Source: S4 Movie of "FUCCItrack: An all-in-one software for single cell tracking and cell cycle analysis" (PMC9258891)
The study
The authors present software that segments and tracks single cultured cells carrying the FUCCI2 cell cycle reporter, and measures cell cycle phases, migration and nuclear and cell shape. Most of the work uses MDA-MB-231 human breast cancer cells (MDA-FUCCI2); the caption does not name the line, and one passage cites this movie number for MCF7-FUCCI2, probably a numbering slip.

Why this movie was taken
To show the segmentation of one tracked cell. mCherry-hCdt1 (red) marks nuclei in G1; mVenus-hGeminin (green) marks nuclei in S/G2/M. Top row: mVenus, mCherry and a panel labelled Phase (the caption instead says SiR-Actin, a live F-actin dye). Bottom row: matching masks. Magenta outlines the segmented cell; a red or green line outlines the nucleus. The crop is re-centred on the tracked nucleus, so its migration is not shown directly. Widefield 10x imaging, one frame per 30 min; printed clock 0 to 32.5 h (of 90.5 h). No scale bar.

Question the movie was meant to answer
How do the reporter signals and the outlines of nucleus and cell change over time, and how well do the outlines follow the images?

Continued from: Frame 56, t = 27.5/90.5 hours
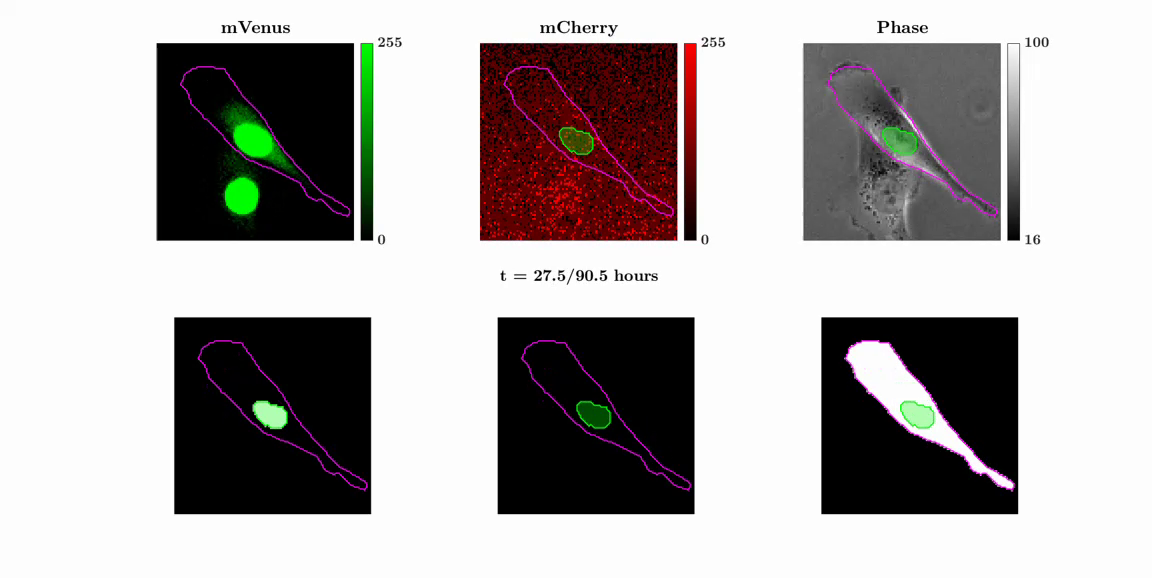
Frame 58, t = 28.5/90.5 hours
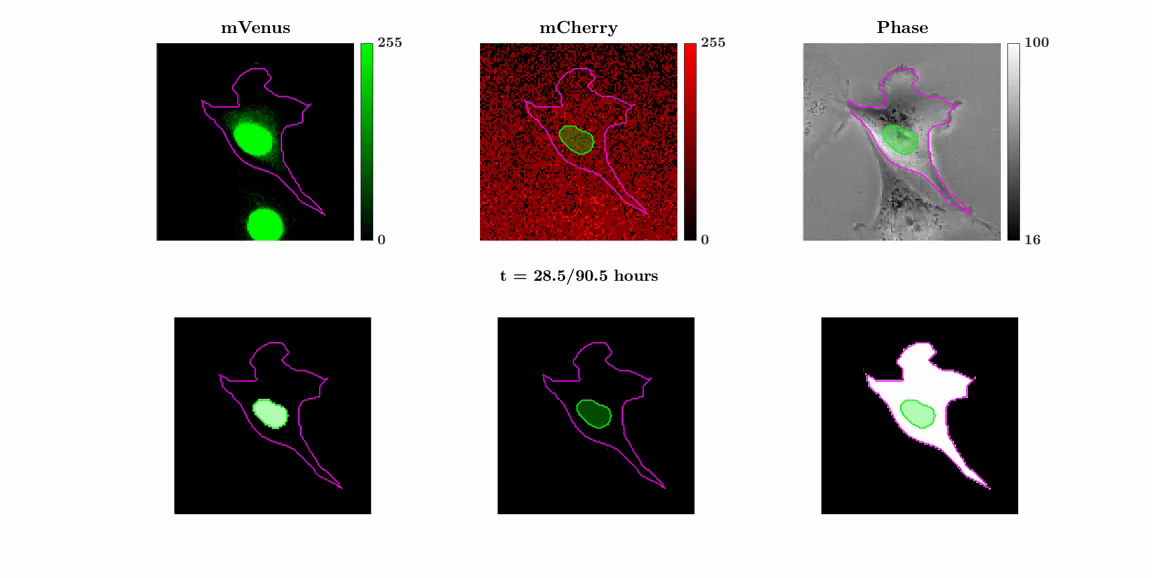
The cell, still in S or G2, gives up its single front, tests several directions at once and moves off from the neighbour. By 28 h most of the rounded front has pulled back, leaving a pointed corner, while a new lobe spreads from the side facing away from the neighbour. By 28.5 h a narrow lobe has grown between that corner and a second, angular one. Local Rac–Arp2/3 protrusions probably compete again, with persistent adhesions holding the corners and tension curving the edges between them.

The gap between the two nuclei widens, and the fixed-view companion movie shows why: the tracked nucleus advances about 20 µm in the hour while the neighbour's nucleus hardly moves. The neighbour's body narrows into a neck still reaching the tracked cell, suggesting they separate under tension through lingering contact. This delayed parting, with new protrusion on the free side, fits contact inhibition in the tracked cell, though it was already travelling this way.

The tail thins and a fine thread continues past its outlined tip, so part of its shortening is a segmentation artefact. Nuclear mVenus-hGeminin stays strong and mCherry-hCdt1 shows no clear return, so there is no visible phase change.

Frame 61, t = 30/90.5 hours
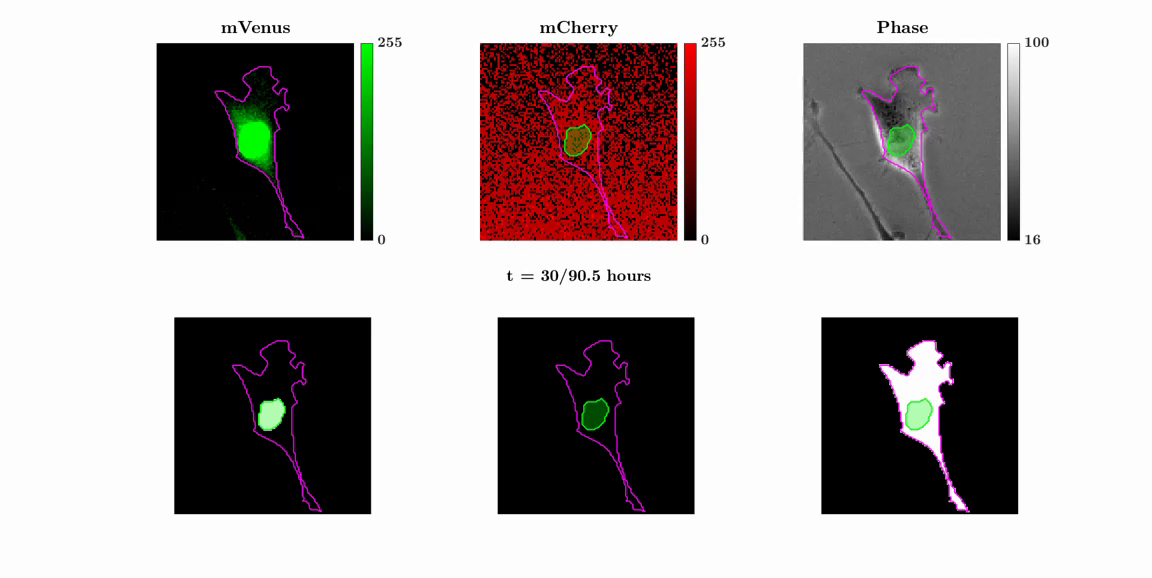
The cell, still in S or G2, resolves its competing protrusions into one front facing away from the neighbour, then loses most of it. The lobes merge by 29 h into a rounded fan, which becomes cornered by 29.5 h. By 30 h it has shrunk to a pointed corner, a narrow lobe and small ragged projections. Probably the fan's actin network pulls back faster than it is rebuilt, while remaining adhesions hold the points. The tail stretches to the crop edge, so the rear probably stays anchored.

The neighbour's body leaves the crop, with a long process trailing past the tracked cell without visibly touching its body. A fine thread still seems to link the neighbour to the tail at 29.5 h. This strengthens the case for separation, but the front's later collapse shows that losing contact does not secure persistent polarity.

The nucleus turns from crosswise to lengthwise and narrows with the body. The mVenus-hGeminin haze brightens there, again fitting thickening, and no distinct nuclear mCherry-hCdt1 returns.

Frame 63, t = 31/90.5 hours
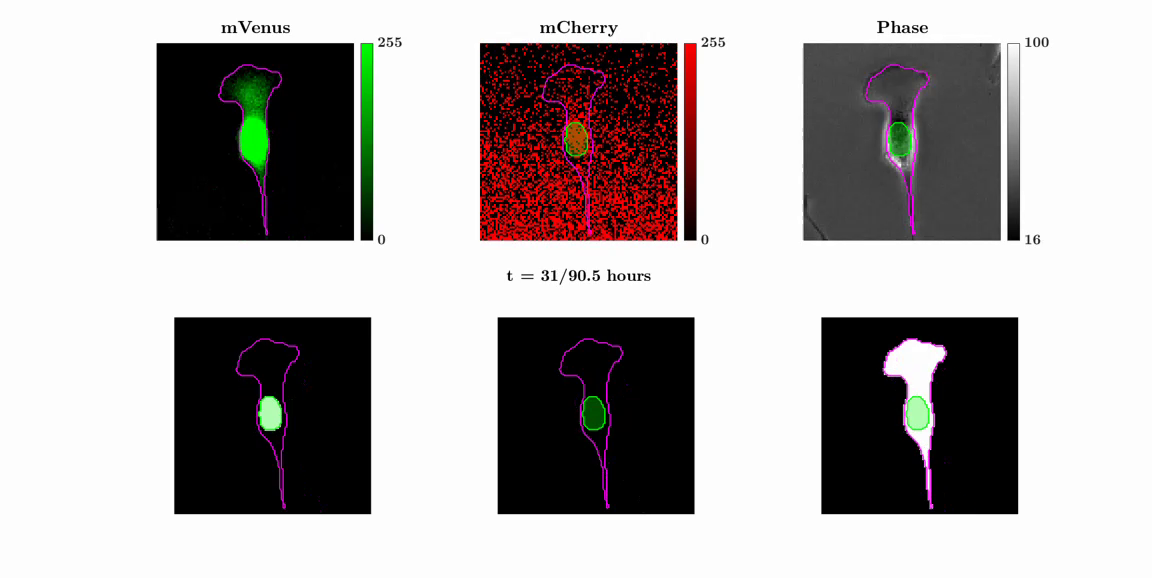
The cell, still in S or G2, rebuilds its front along the same axis and dashes forward past its old side anchors. In the fixed-view companion movie its nucleus travels about 43 µm in the hour, some 30 µm of it in the last half hour, against roughly 10 µm per hour earlier. The narrow lobe left at 30 h swells into a rounded front by 30.5 h and spreads into a fan on a narrow neck by 31 h, probably through renewed Rac–Arp2/3 actin growth. The pointed corner, ahead of the nucleus at 30 h, lies beside it as a thin side process at 30.5 h and is gone by 31 h. This fits the nucleus advancing past a lingering adhesion that then releases. The tail tip hardly moves, so the tail is stretched thin behind the advancing body. The earlier front collapse was therefore a pause, not a loss of polarity.

The nucleus turns crosswise and notched while the side processes span the body, then lengthwise and oval as the cell narrows, suggesting that cytoskeletal tension shapes it. The neighbour's process almost leaves the crop because the tracked cell runs ahead of it.

Nuclear mVenus-hGeminin stays strong. The nucleus looks slightly denser in mCherry at 31 h, but mask tint and noise prevent calling it Cdt1 return. The outline cuts the tail short at 30.5 h.

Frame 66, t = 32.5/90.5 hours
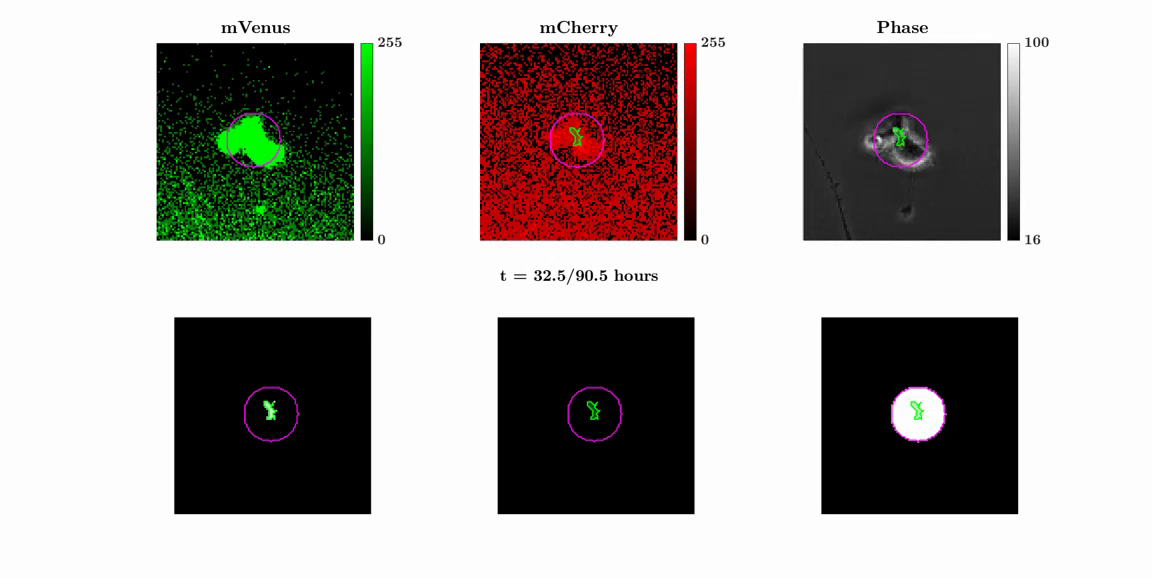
The cell enters mitosis and by 32.5 h has almost certainly divided or begun to, so it was in late G2 or already starting mitosis at 31 h. Within 30 min it drops its fan, pulls in its tail and becomes a sphere. In the fixed-view companion movie the sphere sits about 73 µm behind the nucleus's last position, back beside the neighbour: the stretched cell recoils toward its rear anchor. From other work, CDK1–cyclin B1 dismantles focal adhesions at mitotic entry (PMC9106588); the front probably let go before the tail. The sphere then shifts forward about 28 µm by 32 h, perhaps pulled by retraction fibres.

At 31.5–32 h mVenus-hGeminin fills nearly the whole cell, consistent with nuclear envelope breakdown, though saturation hides chromosomes. By 32.5 h the sphere has become a lobed, constricted mass. In the companion movie its mVenus drops by over 90% within that half hour while the neighbour's stays bright, as expected once APC/C destroys geminin at mitotic exit. Another cell of this line changes from a sphere to two dimmed daughters just as fast. Blebbing or death is therefore unlikely, though two daughters are not clearly resolved. Faint, diffuse mCherry is not yet clear G1 Cdt1 return.

The neighbour appears behind the sphere because the tracked cell came back to it. An mVenus-positive speck left behind may be cytoplasm shed by the tail.

The outline becomes a fixed-looking circle that cuts the lobes, and the nuclear mask shrinks to a fragment, so neither measures the daughters.

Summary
The cell couples its cycle to timed proteolysis while actin protrusion and rear adhesion drive its movement. It begins in G1, with nuclear mCherry-hCdt1 and no distinct mVenus-hGeminin. By about 4.5 h it has reversed polarity, and the old front becomes a long tail. Geminin emerges faintly by 8–8.5 h and registers in the mask at 10.5 h, as expected once APC/C-Cdh1 is off. A fixed-view companion movie of the same cell, with steadier brightness, shows Cdt1 falling from about 15 h to the display floor by 22 h, probably through SCF-Skp2. Here its last trace fades between 24.5 and 26 h, so the cell is clearly in S or G2 by then.

The cell repeatedly spreads and withdraws its front while its tail holds. It advances at roughly 10 µm per hour, slides back about 34 µm when its front fails at 19–20.5 h, recovers, and loses its tail at 22.5–23.5 h. A neighbour touches its body from about 25 h; the tracked cell moves off after 27.5 h. It rounds at 31.5 h, recoiling about 73 µm, and by 32.5 h has almost certainly begun dividing, with a steep geminin loss. Daughters and their return to G1 are not resolved.

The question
The movie answers this partly. The reporter sequence is clear: mCherry only (0 h), both (10.5 and 20.5 h), then mVenus only (28.5 h). Saturation and apparent per-frame rescaling prevent quantitative levels, and threshold masks lag gradual changes: the mCherry mask empties about 9 h after Cdt1 starts to fall. The cell outline changes from broad fan to narrow spindle to branched shape, and the nucleus often narrows with it. Outlines follow the spread body well (10.5, 28.5 h) but sometimes miss ruffles and thin tails, and the crop cuts off much of the longest tail. They fail at division (32.5 h), where a circle cuts the lobes and a fragment replaces the nucleus. One cell cannot give an error rate.

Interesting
First, the masks overlap for 14 h (10.5–24.5 h), longer than a brief early S phase would suggest, although double-positive cells with an Skp2-type reporter are usually read as early S (PMC7705701). Cdt1 stays level for about 7 h after geminin appears, then declines slowly. G1/S may be prolonged, or clearance of the fragment may be slow. The overlap is fairly certain, its cause uncertain. Another cell of the line also stays double-positive for about 10 h. Unsaturated imaging with a PCNA reporter, plus EdU pulses, would time replication.

Second, the tail acts as a tether about 100 µm long: the cell advances from it, slides back toward it when the front fails, and snaps back toward its rear anchor at mitotic rounding. The tail let go as a neighbour's front reached its far end. The movements are clear; tension as the cause, and any role of contact, are guesses. Faster imaging of paxillin with traction force measurement could separate adhesion failure from increased contraction.

Third, the nucleus narrows in spindle-shaped cells (20.5 h) and rounds or turns as the body broadens; its short axis tracks the cell's width there (rank correlation about 0.7 before mitosis), suggesting cytoskeletal force on it. The association is fairly firm in this one cell, though masks contribute error. Confining cells on micropatterned lines, with myosin II inhibition or LINC disruption and a DNA dye, would test it.

